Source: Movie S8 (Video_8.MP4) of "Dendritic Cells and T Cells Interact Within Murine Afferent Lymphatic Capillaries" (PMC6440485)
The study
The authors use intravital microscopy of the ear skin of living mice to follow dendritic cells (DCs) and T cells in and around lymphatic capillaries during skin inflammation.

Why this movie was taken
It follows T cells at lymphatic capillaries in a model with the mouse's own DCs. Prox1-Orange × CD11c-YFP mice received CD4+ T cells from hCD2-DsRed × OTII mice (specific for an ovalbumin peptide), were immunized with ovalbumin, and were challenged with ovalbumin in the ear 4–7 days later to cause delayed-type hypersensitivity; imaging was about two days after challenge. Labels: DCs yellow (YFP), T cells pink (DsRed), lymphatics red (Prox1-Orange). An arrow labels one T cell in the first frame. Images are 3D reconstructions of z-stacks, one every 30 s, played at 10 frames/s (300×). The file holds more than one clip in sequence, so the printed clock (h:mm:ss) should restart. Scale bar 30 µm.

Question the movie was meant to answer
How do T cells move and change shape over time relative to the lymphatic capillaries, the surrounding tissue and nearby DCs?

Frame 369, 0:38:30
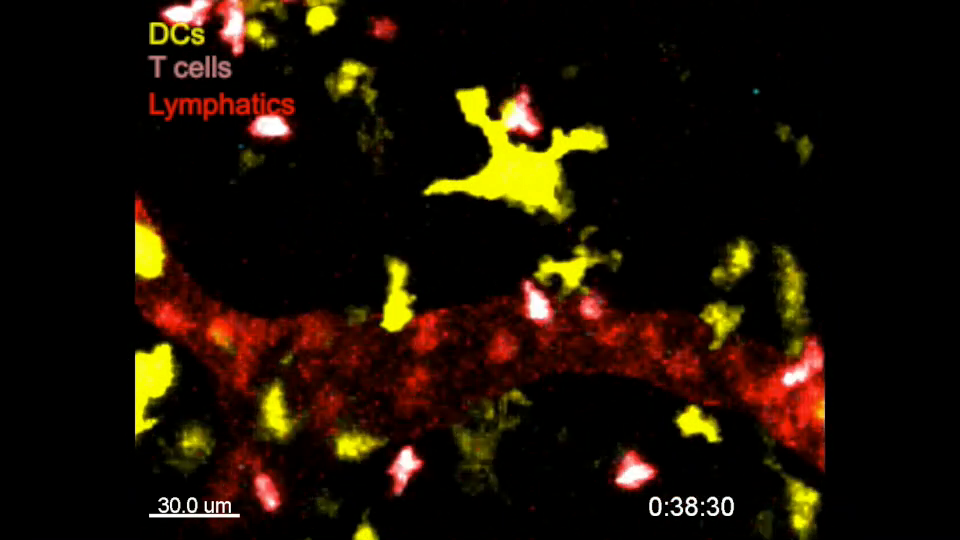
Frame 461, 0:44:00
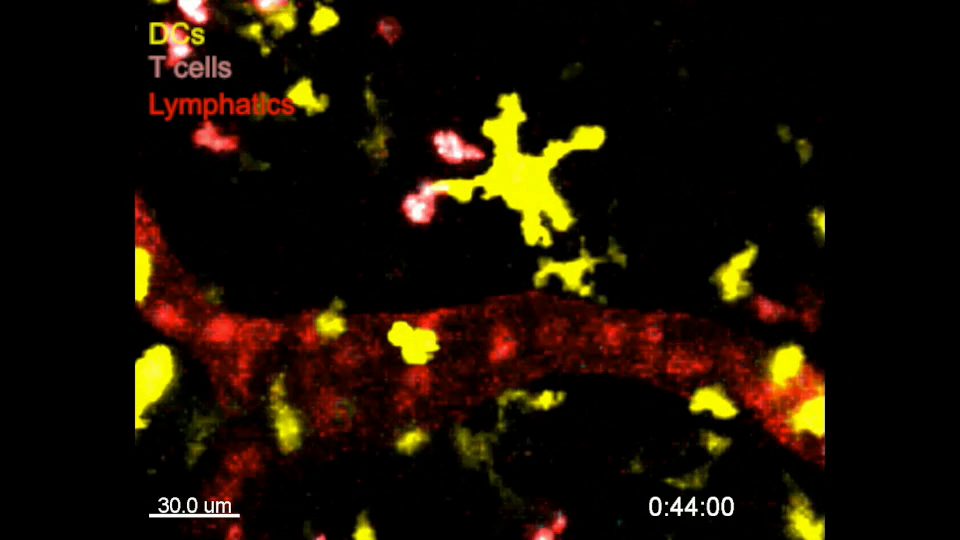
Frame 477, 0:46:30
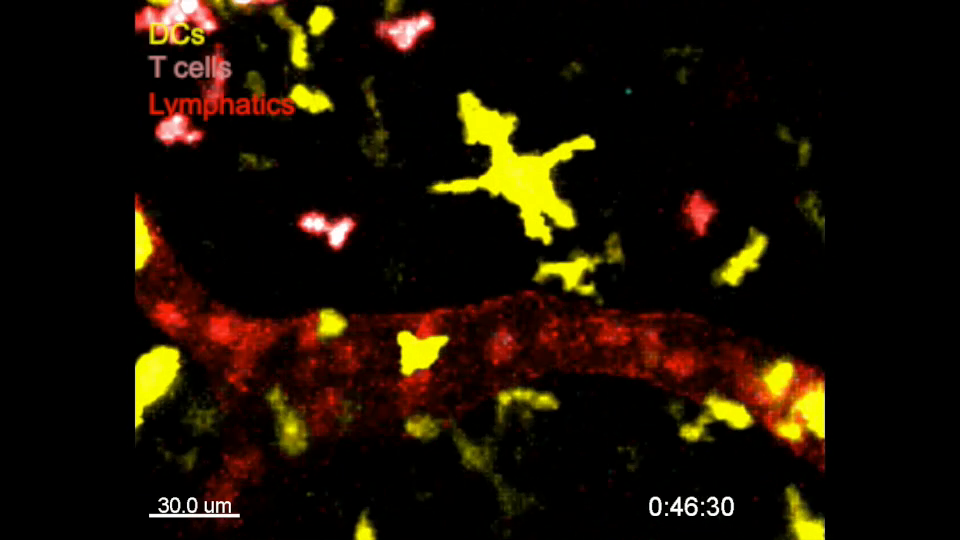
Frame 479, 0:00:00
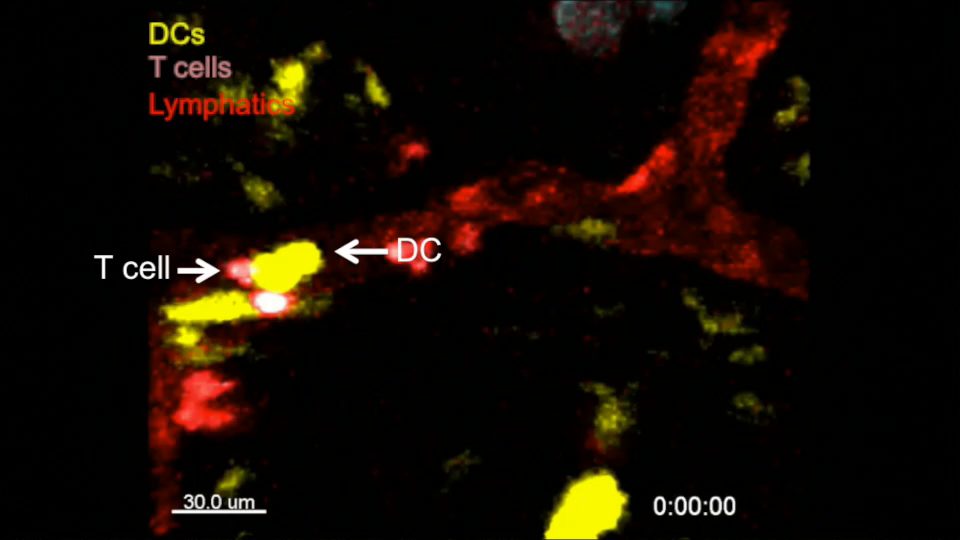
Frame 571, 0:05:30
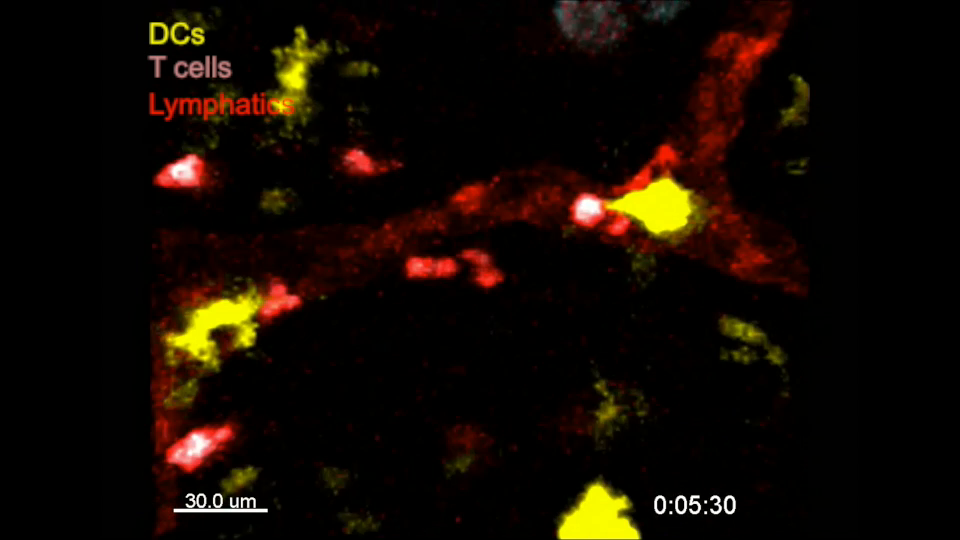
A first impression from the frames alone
Both exiting T cells probe the wall, withdraw, then commit at nearly the same place. Seen: each cell pushes a small lobe past the margin, pulls it back, and crosses on a later push with a waist at the margin. In clip 1 the lobe appears at 0:36:30-0:37:00, is gone by 0:38:00, and the cell is out by 0:40:30. In clip 2 two lobes are present by 0:16:00, there is a pull-back around 0:19:30, and the inner lobe is lost by 0:23:30. Established: lymphatic capillaries have discontinuous button junctions, and squeezing through small gaps is limited by the nucleus. Inference: lumen-to-tissue exit may include a reversible gap-testing step, with nuclear passage or junction opening as the commitment point. T cells leaving lymphatic capillaries back into inflamed skin is itself unexpected if these vessels are thought of as one-way drains. Two events only, from projections.

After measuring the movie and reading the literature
T cells back out before leaving lymph capillaries
In two of three T cell exits measured, the cell appeared to push part of itself past the edge of a skin lymph vessel, draw it back, and then leave a minute or a few later within a few micrometres of the same spot, but these flattened views cannot prove that the wall itself was crossed each time.

What these movies cannot show comes first: there are no cross-sections, no junction label and no nuclear label, so whether each lobe truly crossed the wall is untested.

T cells are usually thought to use lymphatic capillaries as a way out of tissue. This movie shows the reverse trip, which the authors report. The question was whether the two marked cells test the wall and withdraw first. In projection, both do; counting a third exit in Video 7, the tally is 2 of 3.

In clip 1 a round T cell inside the vessel profile reaches the wall and sends out one lobe, then two. The share of its area beyond the margin rises to 0.19 by 37:00, falls to 0.01 at 38:00, then climbs to 0.97 at 40:30. It leaves where its second lobe had been, 6-7 um from the first.

Clip 2 is more striking than first described. A bud forms at about 15:00 and by 18:00 roughly four fifths of the visible signal lies beyond the margin. At 19:30 almost all of it is back within the vessel profile, then it goes out again and is free at 23:30. The outside part stays within 2-4 um of one place. From 19:00 to 20:00 the inner signal gains what the outer loses and more, while a neighbouring cell and the vessel show no matching loss.

Several measurements weaken this. The total signal of the clip 2 cell varies about two-fold, so the outside part at 18:00 may be only half of the cell. Lobed shapes are common in T cells elsewhere: 43% of detections in tissue and 57% of those on the margin. Another T cell slides across the clip 1 vessel profile, and an unmarked clip 2 cell goes out and back without exiting. The Video 7 exit is one smooth push over about two minutes. No base rate in non-exiting cells was measured.

A reversible exit therefore fits best, but the mechanism is untested. Nuclear passage as the commitment point is not supported.

The paper reports exit, squeezing and a 2-5 min crossing. I found no withdrawals in its text, in Fig. 4 or in the supplement passages read. Clip 2 takes 8.5 min from first protrusion, though its last push alone fits the stated range. Endothelial probing and return of a neutrophil to a venule lumen are known, and CD4 T cells cross lymphatic endothelium poorly in this direction in vitro. I read this as a known behaviour in a new setting, in two cells.

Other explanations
1. Overlap in depth, about 25%: lobes lie above or below the vessel and only appear to cross. For: no cross-sections; clip 2 signal total varies two-fold; another T cell slides across the clip 1 vessel profile in about 1.5 min; the out-and-back cell. Against: waist at the margin, fixed site, and the long round stay of the clip 1 cell within the profile. Cannot be excluded.
2. Ordinary amoeboid shape change at the wall with no gap testing, about 10%: lobed shapes are common in tissue and margin-straddling T cells. Against: absent in the clip 1 cell before the wall. The movie cannot separate this from probing, since probing is amoeboid protrusion.
3. Two cells in clip 2, about 5%: inner and outer parts look detached in some frames. Against: the outer bud appears beside one cell at 14:30-15:00, signal passes between the parts, and one cell is left at 23:30.
4. Drift, repeated frames or global dimming: rejected.

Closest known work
NEAREST OPENED: PMC6440485 (source): same exits, squeezing and frequency; no probing or withdrawal found. Left as new: the out-and-back steps before 2 of 3 exits, and reuse of a site.
PMC4504024 (opened at one passage): neutrophil in the sub-endothelial space of a cremaster venule re-enters the lumen. Same: return after entering the wall. Differs: neutrophil, blood venule, crawls back into the circulation.
PMC11294460 (passages): introduction cites leukocytes using protrusions to 'palpate' endothelium for a path of least resistance; DCs prefer lymphatic multicellular junctions. Differs: DCs entering lymphatics.
PMC5431648 (passages): CD4 T cells cross lymphatic endothelium well basal-to-apical and poorly in reverse in vitro; cites live imaging of T cells returning from sinuses to lymph node parenchyma. No probing result in the passages.
PMC12350915 (passages): reverse transmigration in blood vessels. PMC11837973: only reference-list hits.
PMC8039384 (abstract only): leukocytes probe vascular endothelium before breaching junctions.
From memory, not opened: Woodfin 2011 'hesitant' neutrophil transmigration; Grigorova 2009 T cell probing of cortical sinuses.

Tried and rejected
Drift, frame duplication and global dimming as the cause: rejected. A universal probe-and-withdraw step: rejected by the smooth T3 exit. First masks in clip 2 missed lobes and were redone, then checked with a fixed box that excludes the bright neighbour; a check values at 13:00, 15:30 and 19:00 are contaminated and not used. The unmarked out-and-back cell was not counted, because depth is unclear and its late values mix with another cell. Shape solidity as a probe score: not used, since 43% of tissue and 57% of straddling detections are irregular.

